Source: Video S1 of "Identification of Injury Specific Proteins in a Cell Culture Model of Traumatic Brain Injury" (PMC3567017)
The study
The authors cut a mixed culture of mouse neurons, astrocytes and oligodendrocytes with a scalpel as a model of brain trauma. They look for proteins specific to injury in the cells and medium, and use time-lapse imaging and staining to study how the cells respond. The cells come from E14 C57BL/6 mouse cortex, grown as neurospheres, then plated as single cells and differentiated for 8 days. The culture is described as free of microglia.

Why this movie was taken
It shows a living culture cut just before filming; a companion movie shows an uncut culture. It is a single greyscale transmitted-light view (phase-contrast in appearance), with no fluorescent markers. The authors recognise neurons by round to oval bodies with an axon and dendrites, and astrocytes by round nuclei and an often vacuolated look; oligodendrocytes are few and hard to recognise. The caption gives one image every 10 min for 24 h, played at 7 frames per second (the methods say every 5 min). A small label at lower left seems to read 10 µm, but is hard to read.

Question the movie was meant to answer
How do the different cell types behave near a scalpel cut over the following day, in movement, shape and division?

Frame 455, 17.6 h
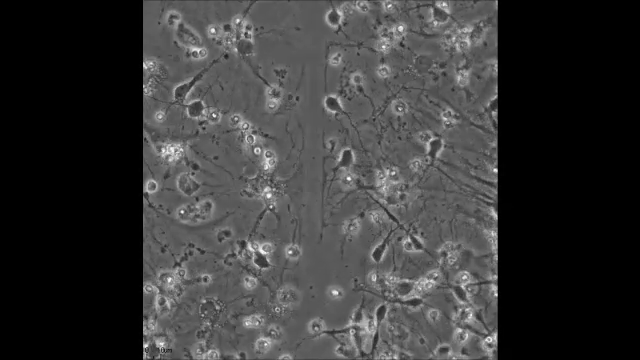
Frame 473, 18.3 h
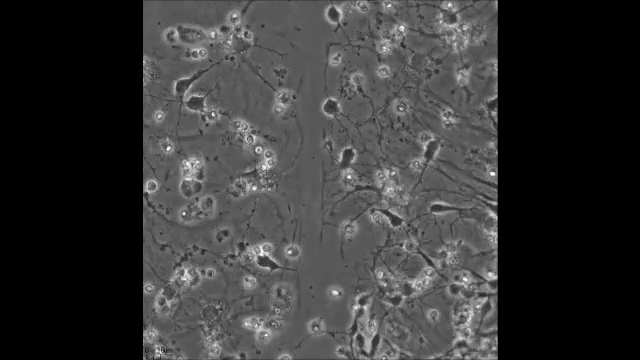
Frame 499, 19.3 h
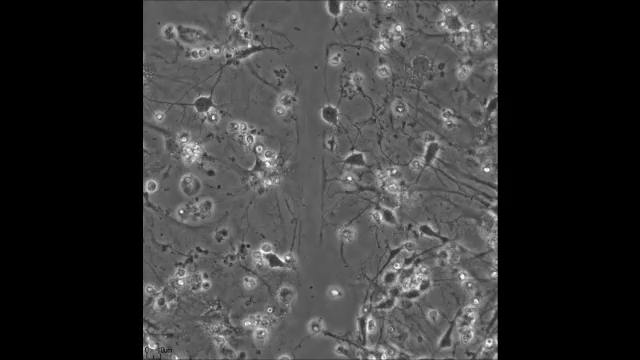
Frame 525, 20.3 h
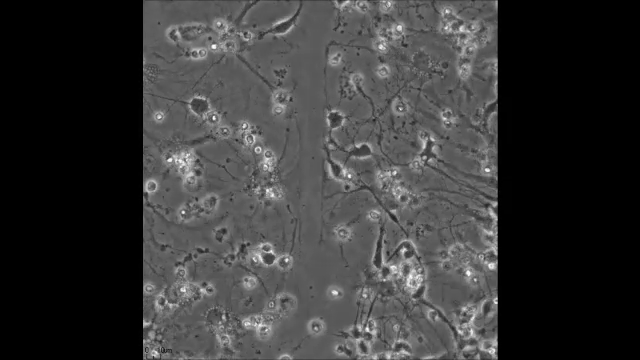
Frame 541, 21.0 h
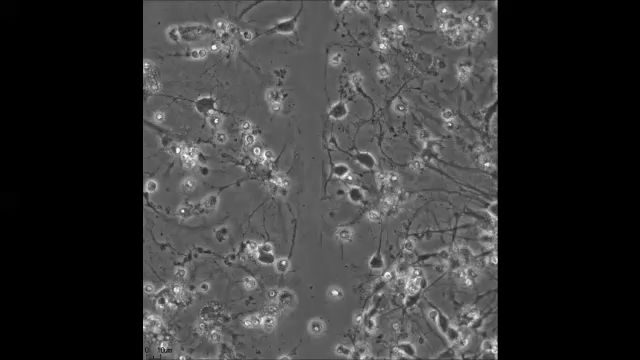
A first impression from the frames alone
A debris group compacts as motile cells ring it, and stays compact after they leave. At 17.8 to 18.5 h the refractile bodies form a loose diagonal string. At 19.2 to 19.9 h they form a tight pile surrounded by about five compact dark somata. The ring breaks up by 20.5 to 21.0 h, but the pile remains fairly compact. Neuron-like migrants may corral debris by pulling on it, or an astrocyte underneath may contract and draw both debris and cells inward. Gathering of corpses by astrocytes is described in this culture model (PMC3312890). A surrounding ring of neuron-like cells is not mentioned in the background.

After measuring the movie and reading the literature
Debris pile tightens as several cells surround it
Near a scalpel cut in a brain-cell culture, one loose string of debris-like bodies rounded up into a tight pile within about half an hour while five or six mobile cells lined its edge, but the same pile was at other times tight without a ring or crowded without tightening, so it is untested whether the cells caused it.

In this cut culture of neurons, astrocytes and oligodendrocytes, debris-like refractile bodies lie in groups, and dark, neuron-like cells move rapidly among them. The first reader saw one group, lower right, tighten while mobile cells ringed it. As a description this holds, for one event in one group. From about 17 to 18.7 h the group is a loose string; between 18.8 and 19.2 h it rounds up, its radius falling from 21.0±1.5 to 15.0±0.9 px by 19.5 h. This is the largest fall in this group in the movie. Immobile neighbours do not shift. About four somata are close at 18.7 h, six at 19.2 h, two or three by 20 h. One stays at the lower edge and others return later, so 'after they leave' is only partly true.

The proposed cause, cells corralling debris, is untested. Images are 10 min apart, debris bodies cannot be followed singly through the step, and nothing labels astrocytes, corpses or force. Two cells arrive at the right end just before the fastest inward step, yet that end moves least in it.

The history of the same pile gives mixed evidence. It was as compact at 2-5 h with two or three cells at its edge, and loosened and split after about five cells surrounded it at 10.3-11 h. By automatic count, which is crude, 2 of 6 episodes with many dark bodies show tightening and 4 do not; but the two largest falls are those 2, and over the movie a higher count goes weakly with a smaller radius (Spearman -0.19), without predicting later change. A ring is thus neither needed nor sufficient, but a contribution from the cells is not excluded. In the uninjured movie one group gathers into two compact piles without a ring.

An ordinary explanation exists. In this culture model astrocyte processes attach to corpses and drag them to the cell body, while neurons migrate over corpse-covered astrocytes unharmed (PMC3312890). The source captions say astrocytes are often covered in debris and clear it. I think an astrocyte gathered the debris and migrants lodged around it (about 50%, inferred); cells pushing or pulling, perhaps together with the astrocyte, is about 30%.

Neither the source passages read, nor its six figures, nor the searches show such a timed ring. What is new is one coincidence. Faster imaging with an astrocyte membrane label would decide: the astrocyte explanation predicts that debris moves with the labelled membrane, whether or not a soma touches it.

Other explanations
1. Mobile cells push or pull the debris together (about 30%). For: two somata reach the right end at u112-113 and wedge in at u114, the interval of fastest inward flow; a bright body on the left travels beside a moving soma; the two largest falls coincide with high dark counts. Against: the end they touch moves least in that interval (-0.6 px); 4 of 6 high-count episodes and the by-eye ring at 10.3-11 h show no tightening. Both causes could act together. 
2. Passive gap closing or shape change (about 12%): a dark body in the middle of the string at (407,289) is present to u111 and gone at u112, and bright material then slides towards its place. Whether it was a neuron leaving or an astrocyte body becoming covered is unresolved. 
3. Imaging or measurement artefact (under 5%): drift, repeated frames and thresholds tested. Soma halos add brightness, but mainly at the outer edge, which should raise the radius. 
4. The refractile bodies are partly live rounded cells: untestable without a death marker.

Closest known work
PMC3312890 (opened in passages): same laboratory and culture model. Its Figure 3A and Video S1 are described as an astrocyte attaching to corpses and dragging them to its cell body; it tracked 17 neurons migrating over gathered corpses, none of which died. Same: gathering of debris, mobile neurons crossing it. Left as new: one event in which several somata line a pile at the moment it tightens fast; not mentioned in the passages read. Not opened, search summaries only: PMC12140228 (migrating neuroblasts modify the shape of astrocytes, adult brain, no debris); PMC7667883 and PMC9592609 (astrocytes clear microglial debris).

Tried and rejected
Template tracking of single debris bodies: holds on the immobile control, but scores fall to about 0.4-0.6 on several pile bodies at u113-114 and trackers jump, so no body-by-body order is claimed. Two earlier dark-soma counters missed the known ring (0 found at u114-117), so their lag results and correlations are discarded, including one of -0.29. The third counter finds the ring but overcounts; it is used only for trends. A grid scan of radius falls: the focus window gives 6.2 px; in S1, 4 of 22 windows exceed it, one of which covers this same pile, and in S2 4 of 48 do. The S2 cases viewed were partly bodies entering or leaving the window, so this shows only that a fall of this size is not exceptional.

